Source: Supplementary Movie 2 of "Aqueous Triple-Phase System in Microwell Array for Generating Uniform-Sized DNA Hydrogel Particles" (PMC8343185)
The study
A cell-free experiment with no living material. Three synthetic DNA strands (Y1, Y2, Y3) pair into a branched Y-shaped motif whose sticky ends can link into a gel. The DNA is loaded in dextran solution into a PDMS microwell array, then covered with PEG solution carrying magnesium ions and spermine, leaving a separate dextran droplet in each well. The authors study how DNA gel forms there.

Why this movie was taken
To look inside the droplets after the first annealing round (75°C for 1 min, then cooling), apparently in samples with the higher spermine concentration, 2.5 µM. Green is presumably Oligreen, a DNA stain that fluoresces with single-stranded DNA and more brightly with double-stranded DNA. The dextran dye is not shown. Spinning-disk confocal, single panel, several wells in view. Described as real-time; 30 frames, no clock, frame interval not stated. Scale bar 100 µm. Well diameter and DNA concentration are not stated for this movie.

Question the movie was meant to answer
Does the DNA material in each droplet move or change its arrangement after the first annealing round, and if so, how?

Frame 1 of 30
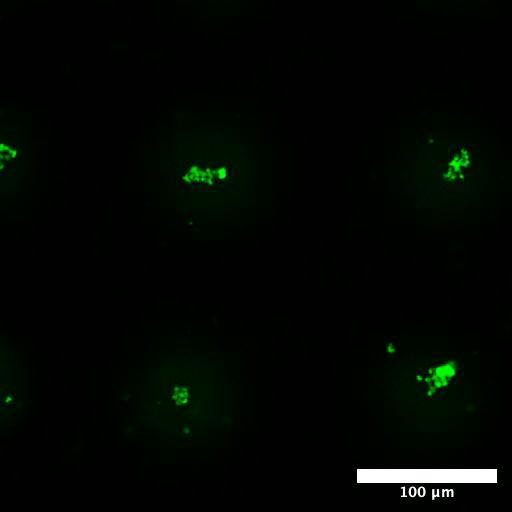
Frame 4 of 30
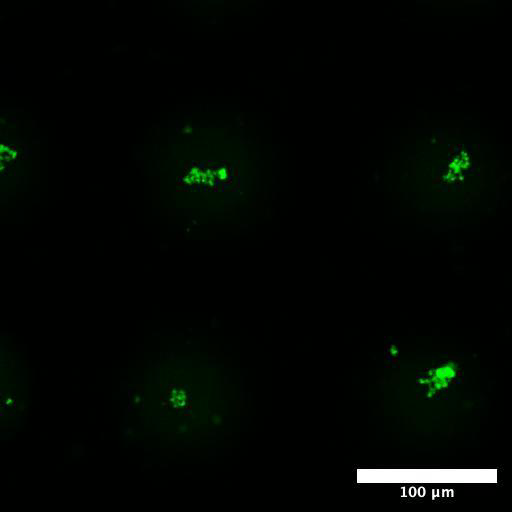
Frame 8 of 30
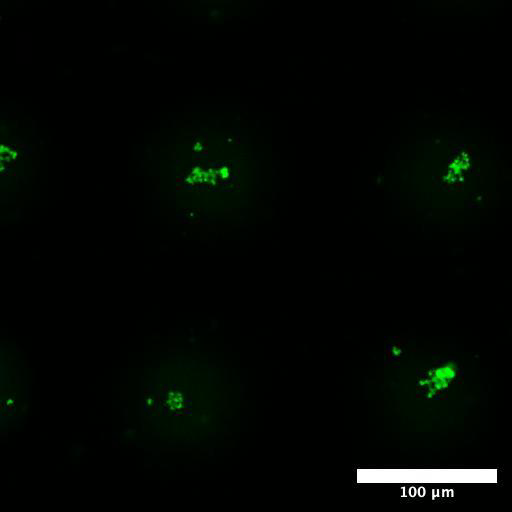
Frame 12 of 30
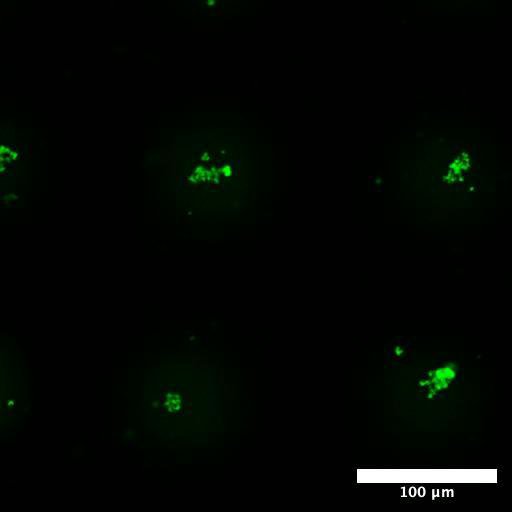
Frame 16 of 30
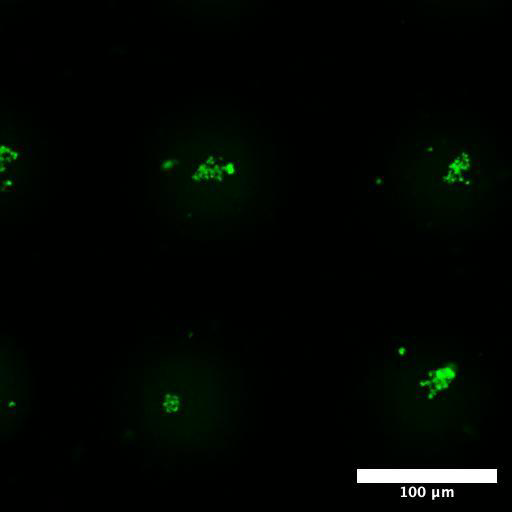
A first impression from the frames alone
A clump and a much smaller grain travel side by side at nearly the same speed. Over the same six intervals the multi-grain clump (about 6 µm across) moves about 15 µm and the single grain (apparent size 2-3 µm) about 16 µm, both converging on the cluster and both slowing. Stokes settling scales with size squared, so a twofold size difference should give a severalfold difference in speed if gravity on a slope drove them. Near-equal speed favours passive carriage by moving fluid, or by a contracting medium, over settling. This separates the two explanations more directly than the focus changes used in the notes. The grain's true size is uncertain because it may be blurred or slightly out of focus.

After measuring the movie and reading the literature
Big and small DNA pieces move equally fast
In one dextran droplet, a clump of DNA gel grains and a single grain about seven times dimmer move toward the central aggregate at almost the same speed, which fits liquid carrying them better than gravity pulling them and supports the convective flow the authors already reported.

The tests that would settle this, beads of several sizes, inverting the chamber and measuring depth, cannot be run on these movies. One test I could run came out partly against me: over all 42 moving tracks in both movies, speed rises weakly with brightness (exponent 0.16, 95% 0.05 to 0.26). My earlier flat result used 20 hand-chosen tracks and is withdrawn as a general claim.

The reader's observation itself holds, as one pair in one well. Each well holds a dextran droplet with pieces of DNA gel. From frame 6 to 12 a multi-grain clump travels 15.3 µm and a single grain 16.8 µm toward the central aggregate, both slowing. The clump is about twice as wide and seven times brighter. They converge rather than travel side by side: separation falls from 30 to 13 µm.

Within that well, at matched distance, the bigger piece is slower in 9 of 10 pairings, or 7 of 10 with another centre. All 10 lie below what settling predicts even for loose clumps (my estimate). The weak positive trend over all tracks is also below that prediction, and it loses significance when faint pieces are left out, but a small size-dependent slip remains possible.

Equal speed does not separate flow from contraction, as the reader noted. Movie 1 helps, in one well of six: 6 of 9 moving tracks go outward and 3 inward, and a large piece speeds up on its way from 16 µm to near the rim. A shrinking medium would not do that. In the main movie 20 of 21 tracks go inward, so outward motion is not general. Two of two clusters followed there keep their size, and three pieces arriving at different times slow in a similar way with position. Circulating flow is the best explanation, about 0.88; the closed loop is inferred, because depth is not measured.

The paper already says this. It reports convective flow after the first annealing at 2.5 µM spermine, gathering aggregates at the top centre, and suspects thermocapillary convection. All six figures were viewed, with the supplement text and Supplementary Figures 5 and 6; no tracking or size test was seen. Convection in a PEG/dextran system is also known. What is left as new is one size comparison.

The driver is untested: residual heat (cooling takes about four minutes), evaporation, laser heating and solute gradients all remain. Interest is low: an ordinary confirmation.

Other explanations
1. Settling or floating along a curved interface (0.06). For: 20 of 21 tracks in the main movie go inward and slow near the middle; the full pool shows a weak rise of speed with signal; one Movie 1 pairing reaches 4.35. Against: the pair ratio is 0.91, where about 4 is expected for a compact body twice as wide or about 1.9 for three loose grains (my estimate); 10 of 10 pairings in the main well and 10 of 11 in Movie 1 fall below the settling ratio; outward motion in one Movie 1 well. A small size-dependent slip on top of flow is not excluded.

2. Contracting gel or medium (0.03). For: it also predicts size-independent inward motion. Against: 6 of 9 tracks outward in one Movie 1 well, though only there; late arrivals repeat the speed-radius relation (3 pieces), and 2 of 2 clusters followed through the movie keep their size (7.9-8.2 and 4.3-4.4 µm radius of gyration).

3. Attraction to the central aggregate (0.02). Against: the 3 pieces followed close in slow down, while attraction should strengthen.

4. Focus, stage drift or compression (0.01). Against: pieces in one well move in different directions at once while others stay nearly still.

Driver of the flow, untested: thermocapillary (the authors' view), buoyancy, evaporation through PDMS, laser heating, salt or spermine gradients.

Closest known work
PMC8343185 (source, opened): same movies; reports convective flow gathering aggregates at the top centre. Nearest known. Left as new: only the comparison of speed with piece size.

PMC9684484 (opened, passages): solutal Marangoni convection in a PEG/dextran system with tracked polystyrene particles. Same: convection carries material. Differs: salt/surfactant driven, droplet in bulk, no DNA gel.

PMC9682619 (opened, passages): review of flow in evaporating droplets dragging suspended material. Differs: liquid-gas interface.

PMC5662569 (not opened, abstract opening): laser-induced convection gathers microparticles. Differs: optical fibre, not two-phase.

PMC11871339 (not opened, abstract opening): laser-made dextran/PEG droplets enriching DNA by the Soret effect. Differs: molecular enrichment.

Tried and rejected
Pooled size-independence over 20 hand-chosen tracks: withdrawn as a general claim, because all 42 moving tracks give a weak positive exponent. Pair agreement produced by the choice of centre: tested, ratio 0.80 or 0.93, so not several-fold either way. One exact linear inflow law: not claimed, per-piece slopes vary from 0.03 to 0.11 per frame. Settling, contraction, attraction and drift: see rivals. Movie 1 centre first set by eye, then measured from the droplet disc; the outward result stands. Five literature searches gave no size test of this kind; not exhaustive.

